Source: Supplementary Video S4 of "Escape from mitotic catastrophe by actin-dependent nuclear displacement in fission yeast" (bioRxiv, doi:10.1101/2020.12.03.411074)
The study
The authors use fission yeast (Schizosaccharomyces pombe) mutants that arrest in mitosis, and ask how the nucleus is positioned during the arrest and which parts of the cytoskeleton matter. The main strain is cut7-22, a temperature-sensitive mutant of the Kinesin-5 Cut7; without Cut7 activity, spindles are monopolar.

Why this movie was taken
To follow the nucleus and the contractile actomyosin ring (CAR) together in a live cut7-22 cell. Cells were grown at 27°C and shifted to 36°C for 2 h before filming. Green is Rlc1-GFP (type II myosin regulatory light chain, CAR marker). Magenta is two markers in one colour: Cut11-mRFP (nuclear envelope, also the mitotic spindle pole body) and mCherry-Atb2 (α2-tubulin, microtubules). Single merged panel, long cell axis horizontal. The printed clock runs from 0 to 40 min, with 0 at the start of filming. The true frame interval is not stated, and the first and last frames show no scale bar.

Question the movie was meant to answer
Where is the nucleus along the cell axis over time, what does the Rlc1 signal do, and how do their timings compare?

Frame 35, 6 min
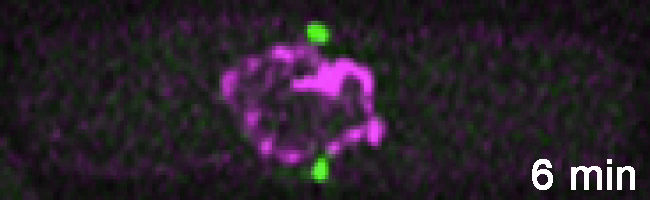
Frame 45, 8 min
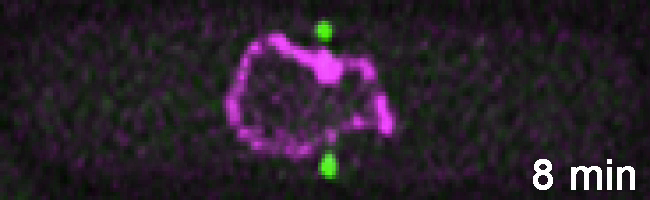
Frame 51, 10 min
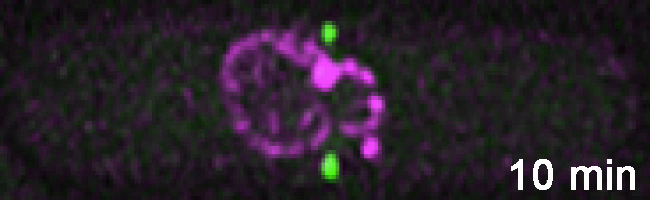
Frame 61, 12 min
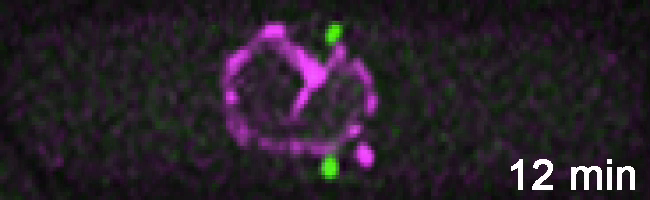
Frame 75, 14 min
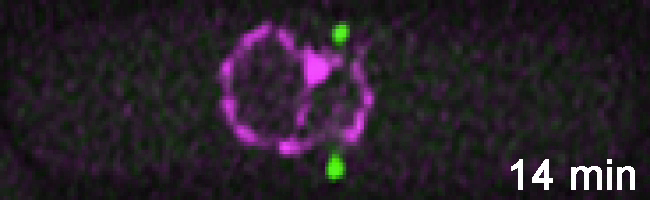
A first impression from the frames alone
The 'far-corner patch' and the 'patch beside the ring' may be one persistent body that slides past the ring plane and halts at the ring. The notes treat these as two structures. In sequence, one bright Cut11/tubulin patch is present in almost every sampled minute from 6 to 20 min. From 8 to 17 min it shifts in small same-direction steps toward the end of the cell the nucleus later moves to. It crosses the ring plane near 15-16 min and stays beside one Rlc1 spot from 17 to 20 min while the nucleus moves on. By 22 min only a thin strand tip remains there. It mostly lies across the nucleus from the main pole mass. At 18-19 min the line from the pole mass points roughly toward it, which resembles a failed bipolar axis. A random membrane fold need not persist or travel this way. Inference: it could be a separated spindle pole body (Cut11 marks mitotic poles; cut7-22 may be leaky), a stable cluster of Cut11 and pore membrane, or the capped tip of a long-lived bundle. The join to a protrusion at 21-23 min favours membrane but does not exclude a pole.

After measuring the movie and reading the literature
Bright nuclear-edge knob drifts past division ring
In one yeast cell stuck in mitosis, a bright knob on the nuclear edge is seen in 16 of 16 one-minute images as it drifts past the division ring and lingers beside it; it looks more like a bulge of nuclear membrane than a second spindle pole, and none of the other movies scored repeats the drift-and-linger.

The key tests could not be run: a pole marker, separate colours for Cut11 and tubulin in this cell, and z-stacks. What the second bright patch on this arrested cut7-22 nucleus is made of is therefore inferred.

What is seen: the movie has 41 distinct images, one per minute. From 6 to 21 min a bright non-pole peak is present in 16 of 16 images, second brightest in 14. It drifts left in eight of nine steps from 8 to 17 min, crosses the plane of the nearer Rlc1 spot at 15-16 min, stays within 17 px of it along the axis until 22 min and is at background level by 23 min. So the 'far-corner patch' and the 'patch beside the ring' are plausibly one feature. That is not proven: steps reach 29 px, the patch dims at 14 min, a strict link breaks at 11-12 min, and loose linking makes equally long tracks from ordinary rim spots. 'Halts while the nucleus moves on' is too strong, because the nucleus barely moved between 17 and 21 min while its lagging lobe retracted; the ring spot also shifts about 20 px.

The pole reading is weak but not excluded. The patch seems to brighten in place instead of splitting from the pole mass. At 12 min the internal strand points almost 60 degrees away; rough alignment is limited to 15-21 min.

Other cells: 4 of 4 scorable movies show some bright non-pole knob, but 0 of 4 show crossing followed by lingering. S3's knob moves away from the ring as the tip of a protrusion. S5's persists for about 4 min after reported actin loss. In S7, with separate colours, knobs reach 2.0-2.6 times the rim in Cut11 and carry tubulin far below the pole, though two to three times the rim median; they last only 2-4 images. Fig 2D shows similar knobs in cut7-22 itself.

Best explanation, about 70%: a Cut11-bearing membrane bulge at the tip of the lagging lobe, swept past the ring as that lobe retracts. Serial replacement of spots (about 35%, compatible with this), a microtubule-pushed tether tip, or a separated pole remain possible. That the ring holds the membrane is untested and unrepeated.

The parts of the source that I read do not describe the patch, although Fig 1D shows this cell. Ruffled, lobed Cut11-marked nuclei without a working spindle are known (PMC2953530), as are pole-free membrane tethers (PMC1993828). What is left as new is the timing of one knob against one ring in one cell.

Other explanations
1. Separated second spindle pole body, about 10%. For: compact, long-lived, opposite the pole mass, near-saturated; slow pole separation without microtubules is published (PMC2953530). Against: no splitting from the pole mass seen, strand not aimed at it at 12 min, fades at 22-23 min while the pole mass stays bright; only one tubulin-bright pole in S7. Not excluded: no pole marker.
2. Serial replacement: unrelated membrane spots counted as one, about 35% (can be true together with the bulge reading). For: steps up to 29 px per minute, dip at 14 min, neighbours at 12 and 16 min, equally long tracks elsewhere on the rim. Against: nearly always one bright candidate on that side, and directional drift.
3. Tip of an intranuclear microtubule bundle pushing out membrane, about 15%. For: S3's knob becomes the tip of a protrusion; such tethers are known (PMC1993828). Against: the line from pole mass to patch falls to or near background in most frames, though an out-of-plane bundle would be missed.
4. Ring or actin holding the membrane, about 10% as the cause of the lingering. For: within 17 px of the ring spot along the axis from 17 to 22 min. Against: 0 of 4 scorable movies repeat it, the nucleus was nearly still then, knobs occur in LatA. No test of cause is possible here.
5. Display or focus artefact as the whole explanation, under 5%: repeats are only hold frames and the patch is seen in 16 of 16 images.

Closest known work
Nearest: PMC2953530 (opened, keyword passages only): fission yeast without a working spindle, including a cut7 mutant with MBC, show a 'wobbly ruffled' Cut11-marked envelope that can pinch in two; ruffling and pole separation need actin. Same: arrest, marker, two-lobed ruffled envelope. Differs: microtubules removed, septation network off, no single knob followed against a ring. Their loss of ruffling in latrunculin is in partial tension with the S5 knob here. What is left as new: only the timing of one knob relative to one ring in one cell.
PMC1993828 (opened, passages): intranuclear microtubules whose end lacks a pole body pull out a membrane tether. Same: pole-free membrane protrusion expected. Differs: other mutants and a model; no ring.
PMC7814194 (opened, passages): published version of the source; same movie, patch not mentioned in the passages seen.
PMC7619396 (not opened, search abstract): nuclear-envelope expansion in closed mitosis, a possible supply of surplus membrane.

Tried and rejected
Finer tracking between sampled images: impossible, 41 distinct images. Link length alone as proof of one body: rejected, other rim spots link as long with loose settings. Pole-to-patch axis: rejected before 15 min. Clipped-pixel comparison of patch and pole: uninformative, almost none counted in either. Cell-end profile for drift: too noisy. Automatic ring finder in S5 (ring absent) and the late S2 track (after about index 25, hopping among rim spots): not used. S9: saturated, not scored. Correction to my first draft: S7 knobs reach 2.6x, not 2.8x, and their tubulin is above the rim median.

